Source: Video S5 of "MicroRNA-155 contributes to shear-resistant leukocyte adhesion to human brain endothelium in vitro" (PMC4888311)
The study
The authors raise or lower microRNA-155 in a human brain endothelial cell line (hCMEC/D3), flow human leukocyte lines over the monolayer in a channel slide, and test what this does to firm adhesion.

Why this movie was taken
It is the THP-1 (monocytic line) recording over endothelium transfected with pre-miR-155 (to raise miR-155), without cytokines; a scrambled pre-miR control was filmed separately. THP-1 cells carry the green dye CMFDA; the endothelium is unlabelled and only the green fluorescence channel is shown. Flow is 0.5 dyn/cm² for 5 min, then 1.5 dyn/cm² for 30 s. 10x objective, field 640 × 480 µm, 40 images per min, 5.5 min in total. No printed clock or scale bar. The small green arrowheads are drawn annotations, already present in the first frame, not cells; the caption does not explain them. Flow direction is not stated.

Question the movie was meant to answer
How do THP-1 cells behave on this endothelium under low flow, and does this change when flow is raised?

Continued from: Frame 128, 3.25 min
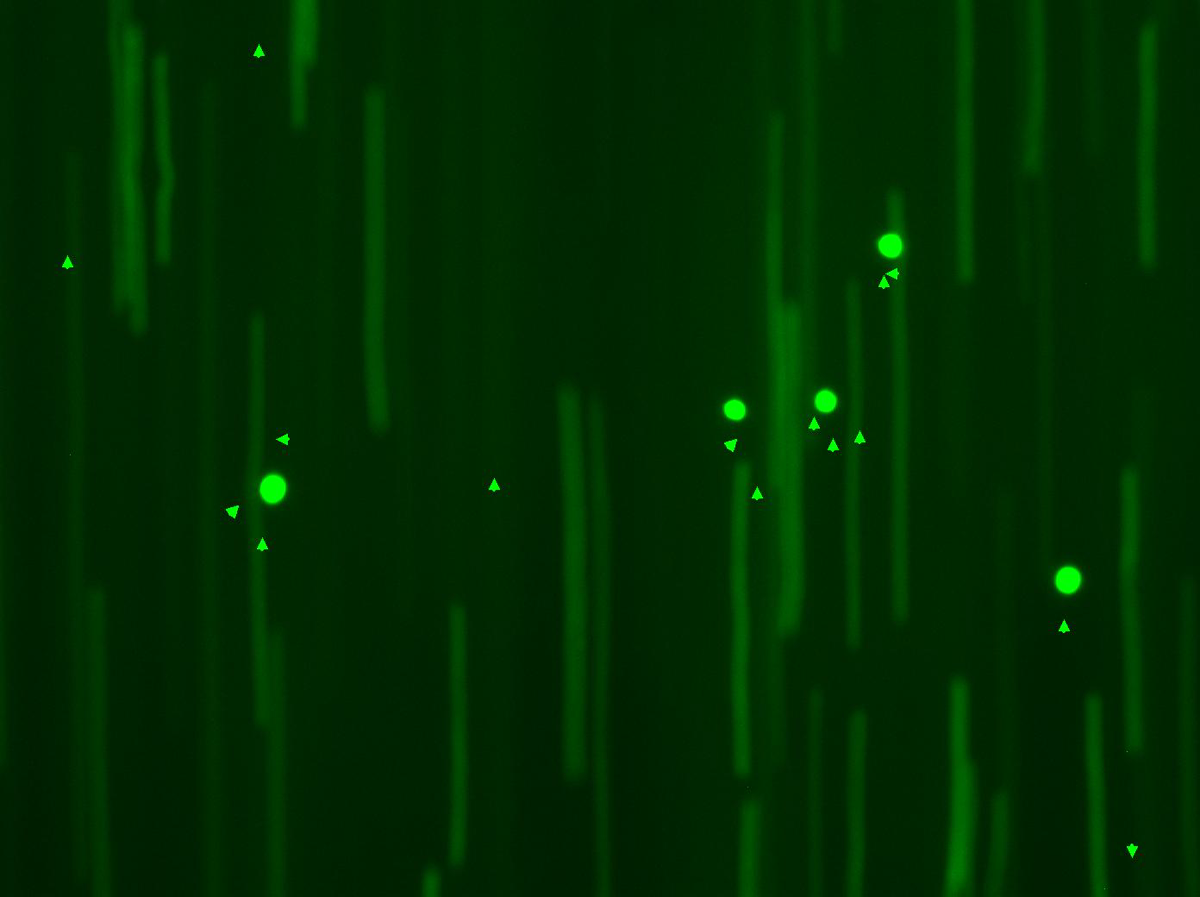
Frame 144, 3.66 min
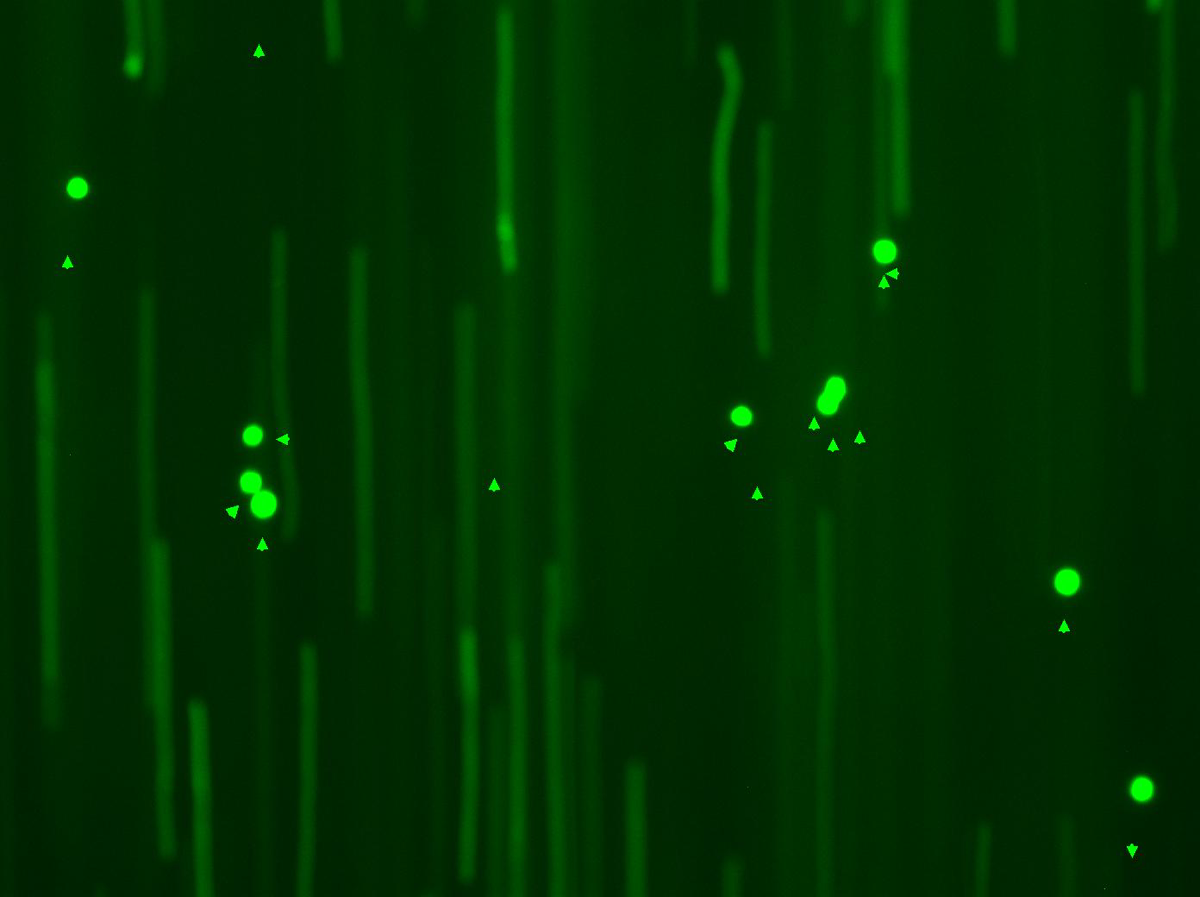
Net capture on the miR-155-raised endothelium is now fast: bound THP-1 cells double from five to ten in about 25 s, and none of the original five is lost. Four of these creep only a few µm, while the most recent slips about 10 µm, mostly by 3.38 min, before its bonds hold.

Three of the five newcomers join bound cells. Two touch a neighbour, and a third, braked at 3.53 min with its tail still trailing, stops just upstream. Bound leukocytes can catch passing ones or slow the flow around them, but an unusually adhesive endothelial patch, perhaps from uneven transfection, would also cluster cells.

Capture remains reversible at first: cells paused at 3.45 and 3.58 min soon leave. Another creeps, disappears by 3.58 min as a streak crosses its lane, and is probably the cell then found against a bound cell, so a failed tether need not end adhesion. The cells stay round, and the two newest holds are untested.

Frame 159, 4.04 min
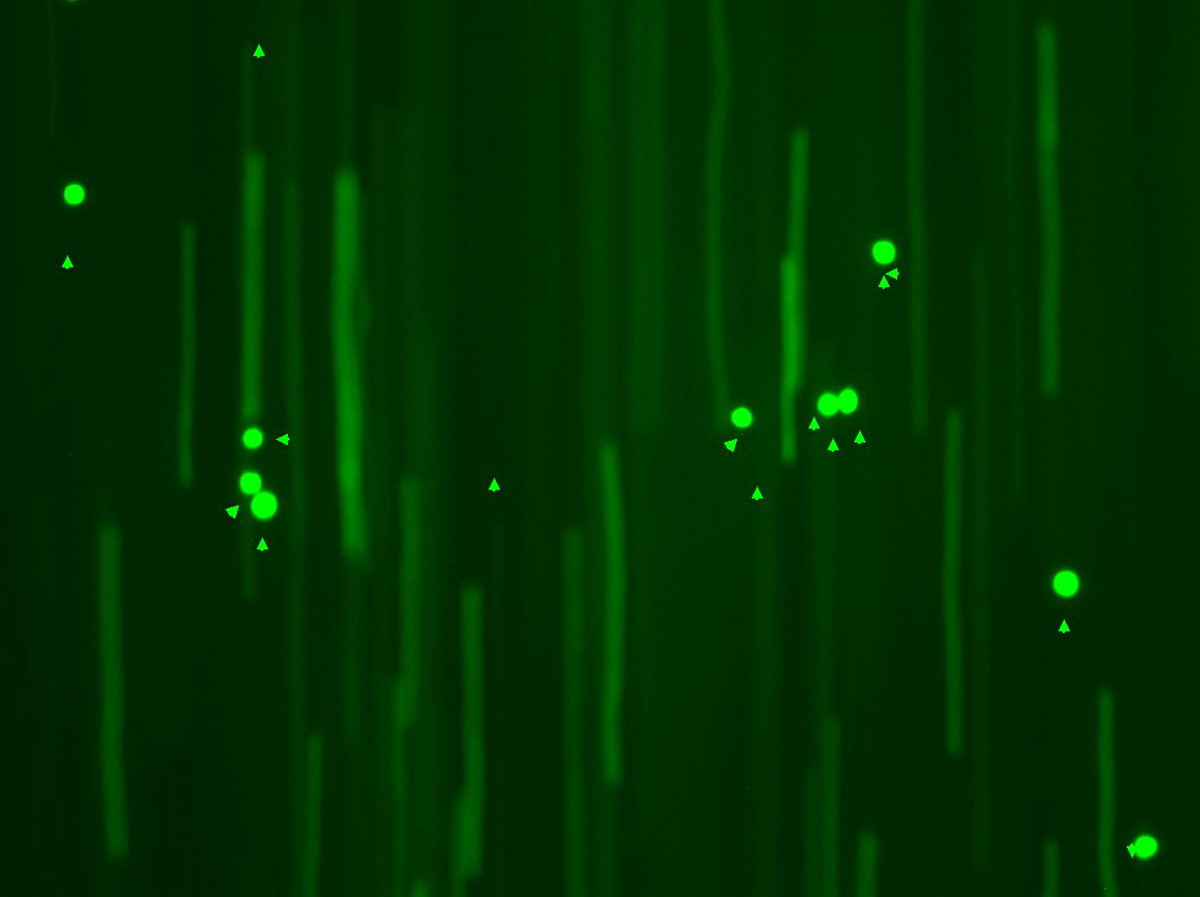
Net capture on the miR-155-raised endothelium has paused: ten THP-1 cells are bound, as before. Contacts continue, but none of the new ones lasts. One cell is held near the upstream edge by 3.73 min and creeps faster and faster, about 1, 3, then 8 µm between sampled images. By 3.99 min it has gone, and a streak brightest at its upstream end runs just downstream, probably the same cell pulled free as its bonds failed faster than they re-formed. Other cells look compact at 3.73 and 3.99 min, then leave within seconds.

The original ten settle instead. The farthest downstream slips about 28 µm in 8 s, then stops after another 2–3 µm, fitting a shift from reversible to firmer, perhaps integrin-mediated, bonds. One of a touching pair swings around its fixed neighbour until they lie side by side across the flow, then holds. Most others creep 0–3 µm. The pause may be chance, and resistance to higher shear is untested.

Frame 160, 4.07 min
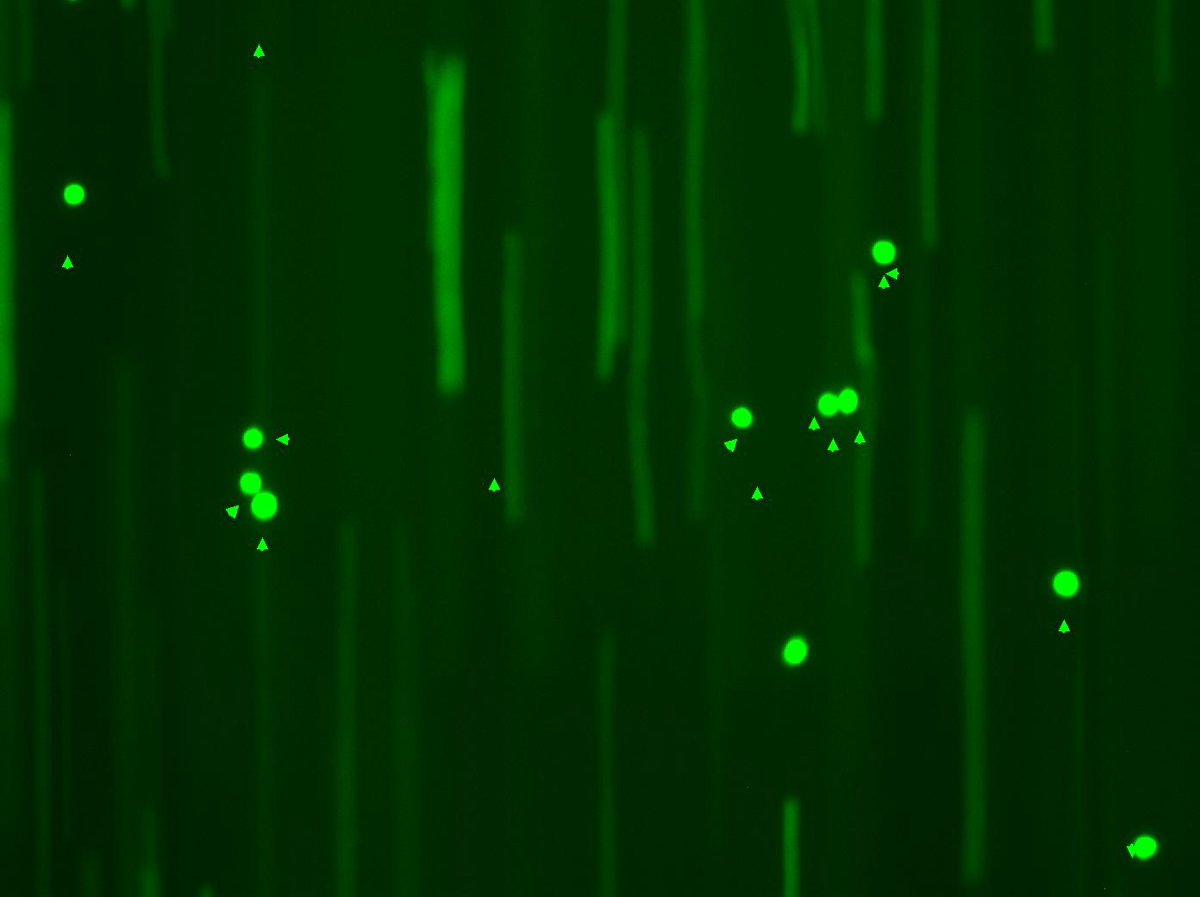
The miR-155-raised endothelium has caught another THP-1 cell, at least for the moment, while the ten already bound show no measurable movement over this 1.5 s. The newcomer is compact, about 13 by 15 µm, and sits on a previously empty patch away from any bound cell, so its capture needed no neighbour's help. At 4.04 min two fast streaks overlapped in its lane upstream, and now one compact cell lies there with a streak about 80 µm further downstream. Probably one of two closely travelling cells was braked while the other was carried on, although they cannot be traced individually.

The cell has no upstream tail, so it was slow throughout this exposure. Its slight elongation, oblique to the flow, could be its own shape or a small slip on young bonds. No arrowhead lies beside it, unlike the longer-held cells, and earlier compact arrivals soon left, so this may be only a brief tether.

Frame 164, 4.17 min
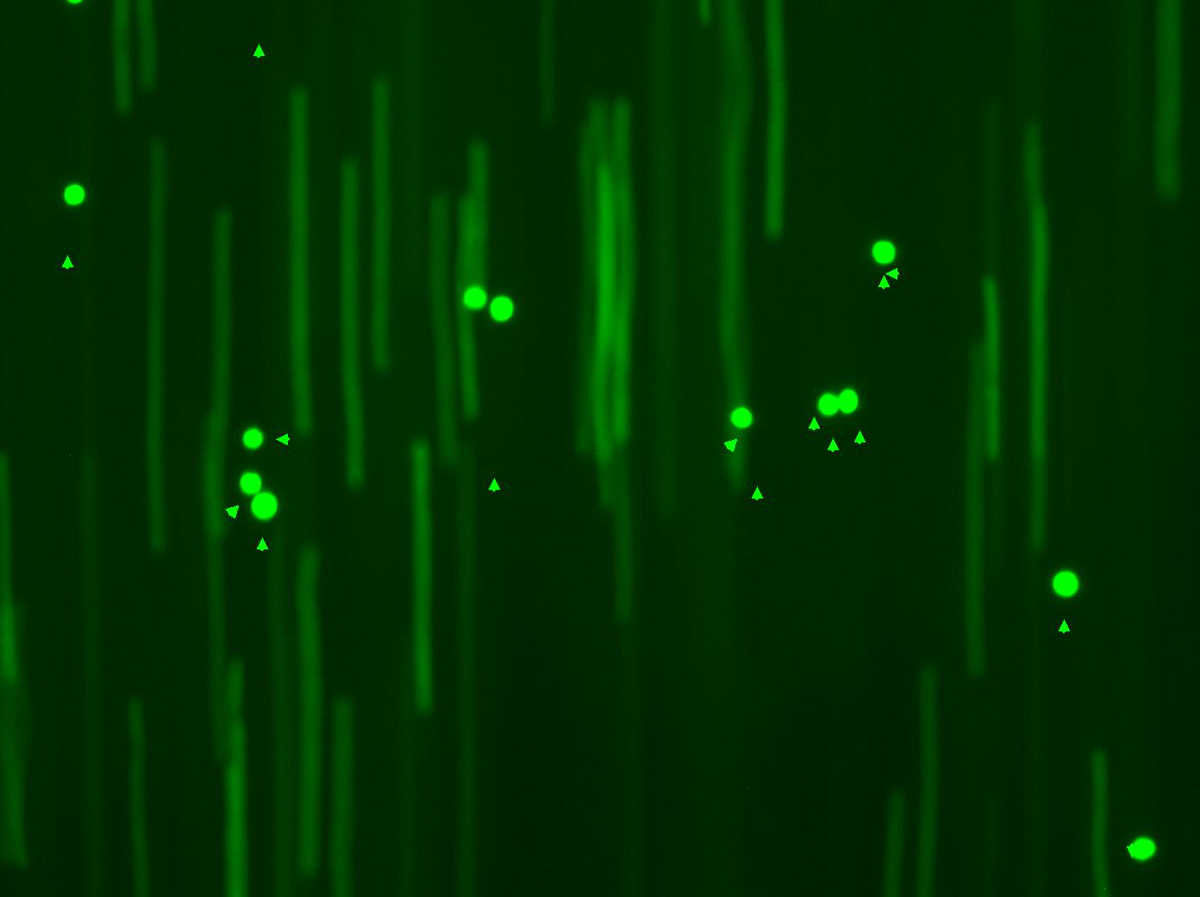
The miR-155-raised endothelium keeps its ten established THP-1 cells, loses the newest and catches two more. The isolated newcomer was gone 1.5 s later, and a bright streak roughly 80 µm long beginning about 25 µm downstream is probably that cell carried off. This supports the earlier suspicion of a brief tether: its few bonds probably failed before more could form.

Elsewhere, on a previously empty patch, a cell appears already round at 4.14 min and creeps only about 2–3 µm by 4.17 min. A second then stops beside it, centres about 15 µm apart. A streak runs into it from upstream, as if it had been braked within this exposure, although other cells are crossing the same lane. The first cell may have helped to catch it, or both may have met an adhesive patch of endothelium.

The ten older cells move no more than about 2 µm, so their bonds hold at this shear. The new pair is still untested.

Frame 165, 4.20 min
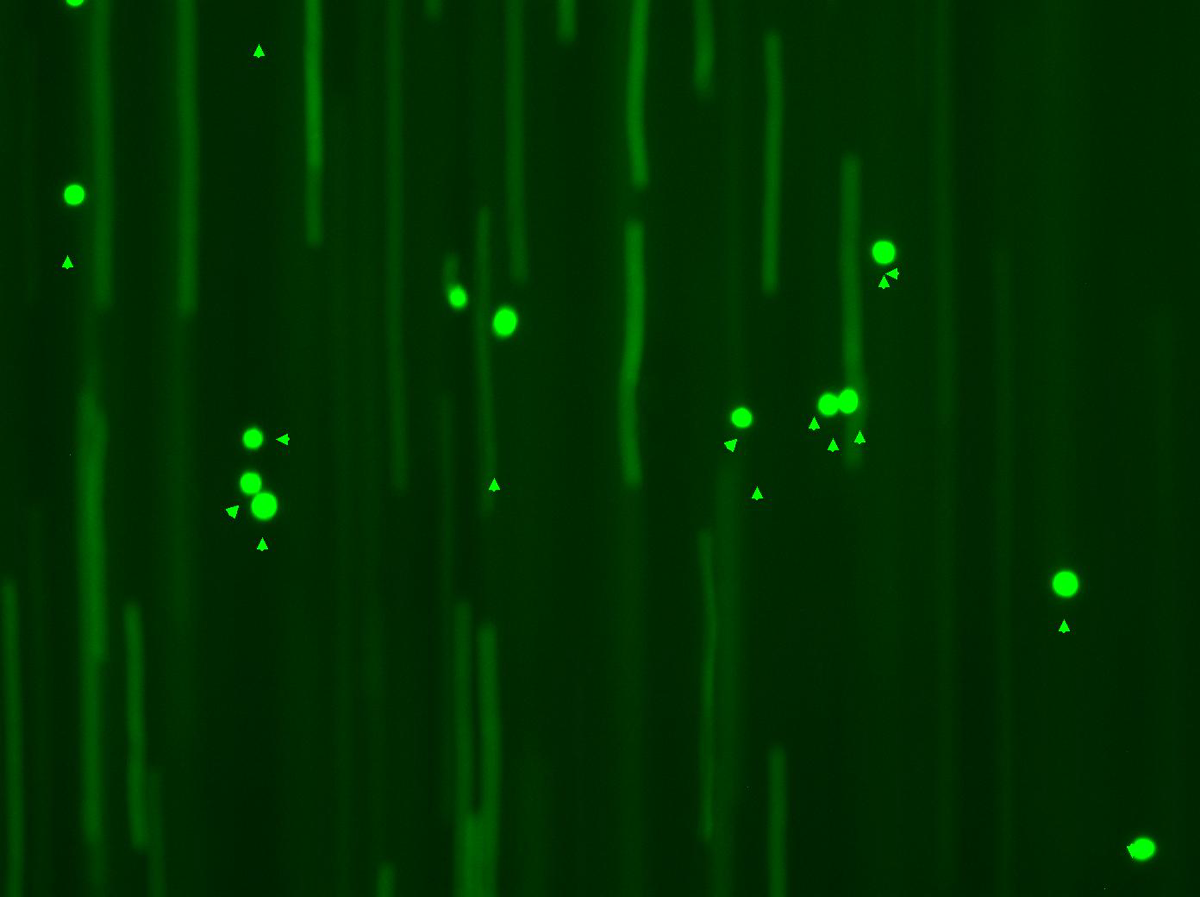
The youngest pair comes apart: one THP-1 cell slips on the endothelium, and the other is probably lost and replaced. The cell that arrived first moves about 7 µm downstream in 1.5 s, after creeping 2–3 µm before, and is elongated along the flow. Its bonds are probably breaking faster than new ones load, although smear during the exposure could account for the elongation.

Its partner's site is empty. A compact cell now lies about 10 µm to the side, looks smaller, and has a roughly 20 µm upstream tail. Flow would hardly carry a bound cell sideways, so this is probably a new arrival being braked, while the partner may be one of the streaks farther downstream. Being beside a neighbour thus did not secure either hold.

The established cells stay put, even where a passing cell's streak crosses one of a touching pair. They now number eleven in view, because one more has crept slowly in across the upstream edge and still shows only its leading part; it was probably bound just outside the field.

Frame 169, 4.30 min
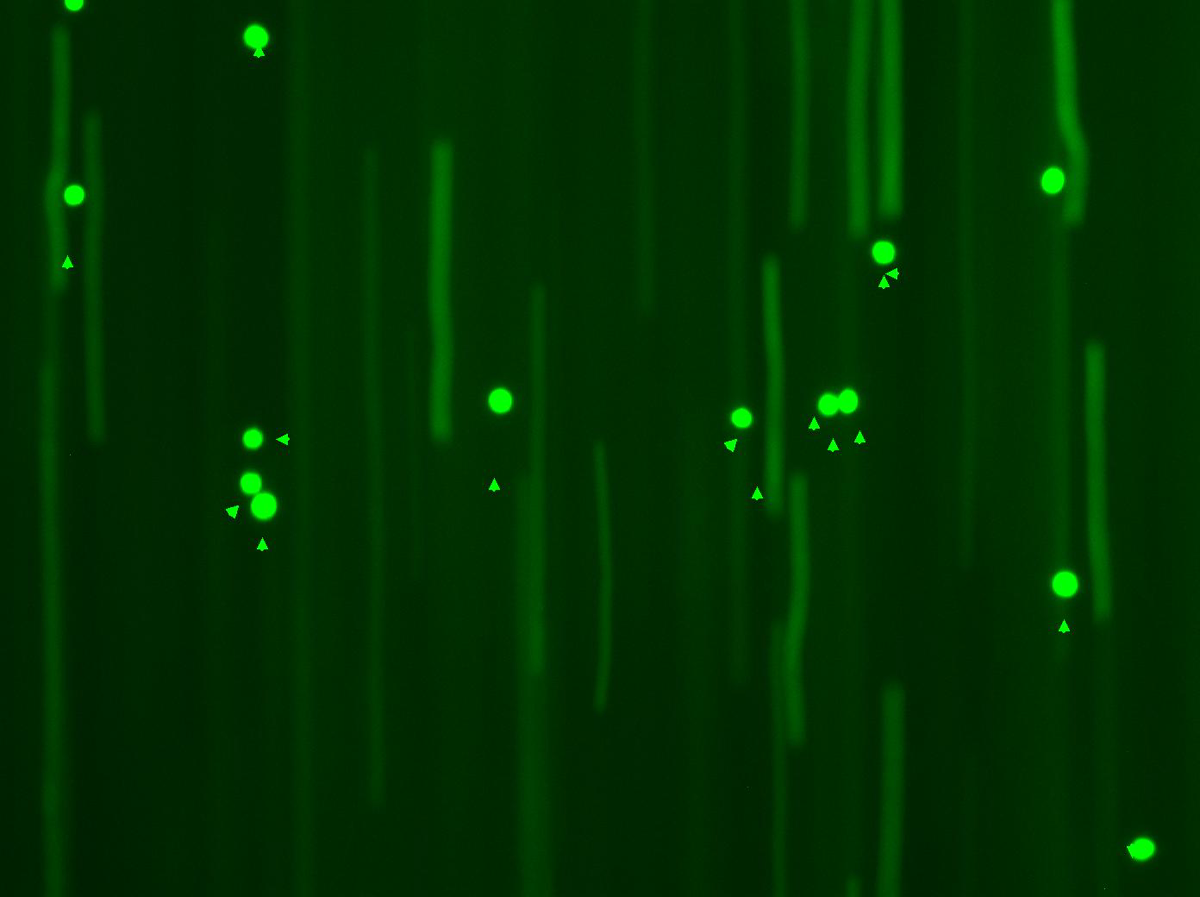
The miR-155-raised endothelium now shows both reversible rolling and rapid arrest. The THP-1 cell that was slipping at 4.20 min stays in contact and travels about 42 µm downstream in 6 s, in uneven steps of roughly 14, 5, 15 and 7 µm. At about 7 µm/s, against 110 µm/s or more for a free cell near the wall, it is probably rolling or sliding as bonds break and are replaced, so my earlier suggestion that its bonds were being lost faster than replaced looks too pessimistic. Its smaller neighbour was gone 1.5 s later, again a brief tether.

By contrast, a cell entering at the upstream edge at 4.22 min moves about 14 µm, then 4 µm, then less than 1 µm, as if firmer, perhaps integrin-mediated, bonds quickly took the load. Another appears compact only at 4.30 min, so its hold is untested. The eleven established cells do not measurably move, even as a passing cell's streak bends around the touching pair.

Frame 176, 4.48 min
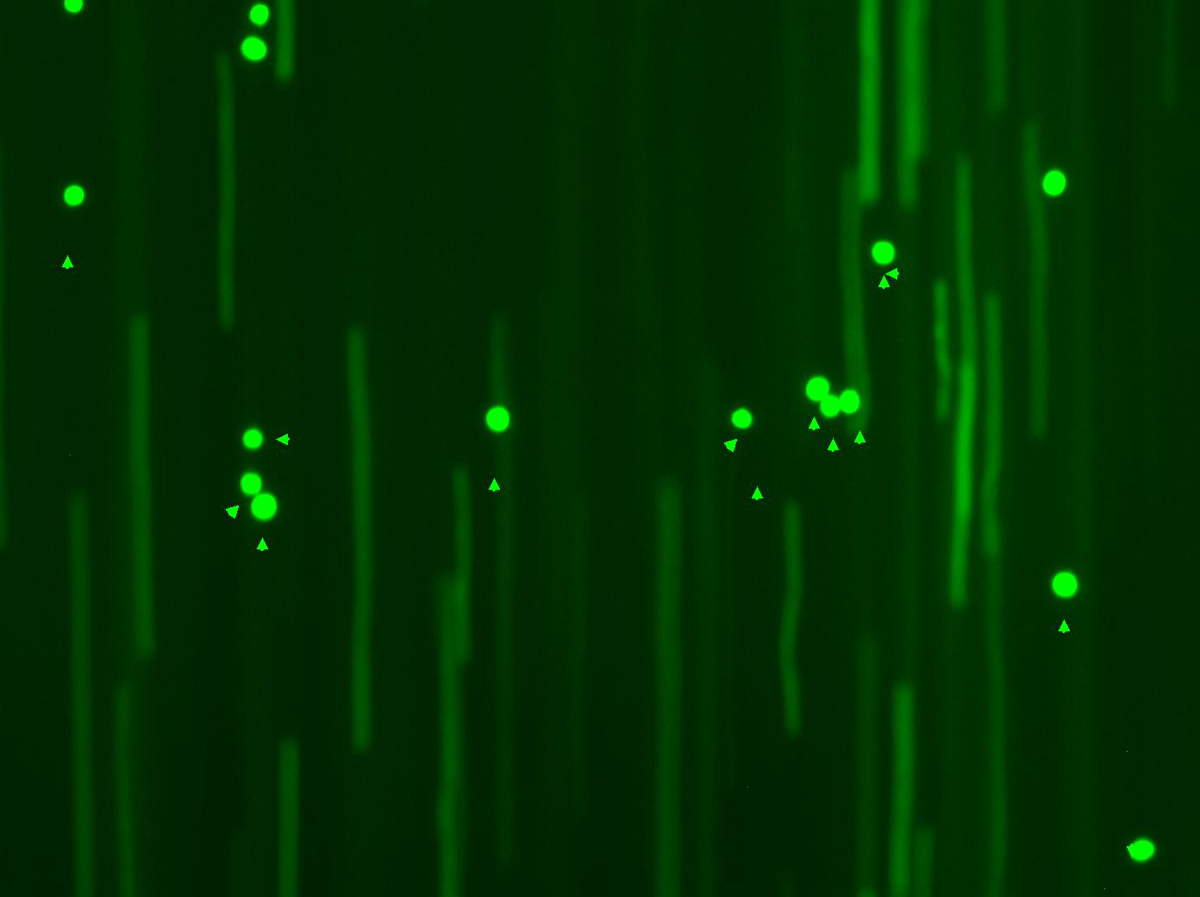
The miR-155-raised endothelium is now keeping more of what it catches. All fourteen THP-1 cells bound at 4.30 min remain, including the one that had just appeared, and two more bring the total to sixteen. Both newcomers, absent at 4.35 min and present by 4.40 min, settle just upstream of held cells. One makes the touching pair a trio, in line with its third arrowhead, and then shifts only about 1 µm. The other, near the upstream edge, slips about 4 µm before slowing. Bound neighbours probably slow passing cells, but a sticky endothelial patch would look the same.

The rolling cell brakes from about 7 to 1 µm/s, creeping 10 µm in 10.5 s, probably as its bonds multiply. The cell I described as rapidly arrested still creeps about 6 µm, so its arrest was less complete than I suggested.

Brief tethers continue: one cell brakes to a bright, tailed spot at 4.45 min and is gone 1.5 s later.

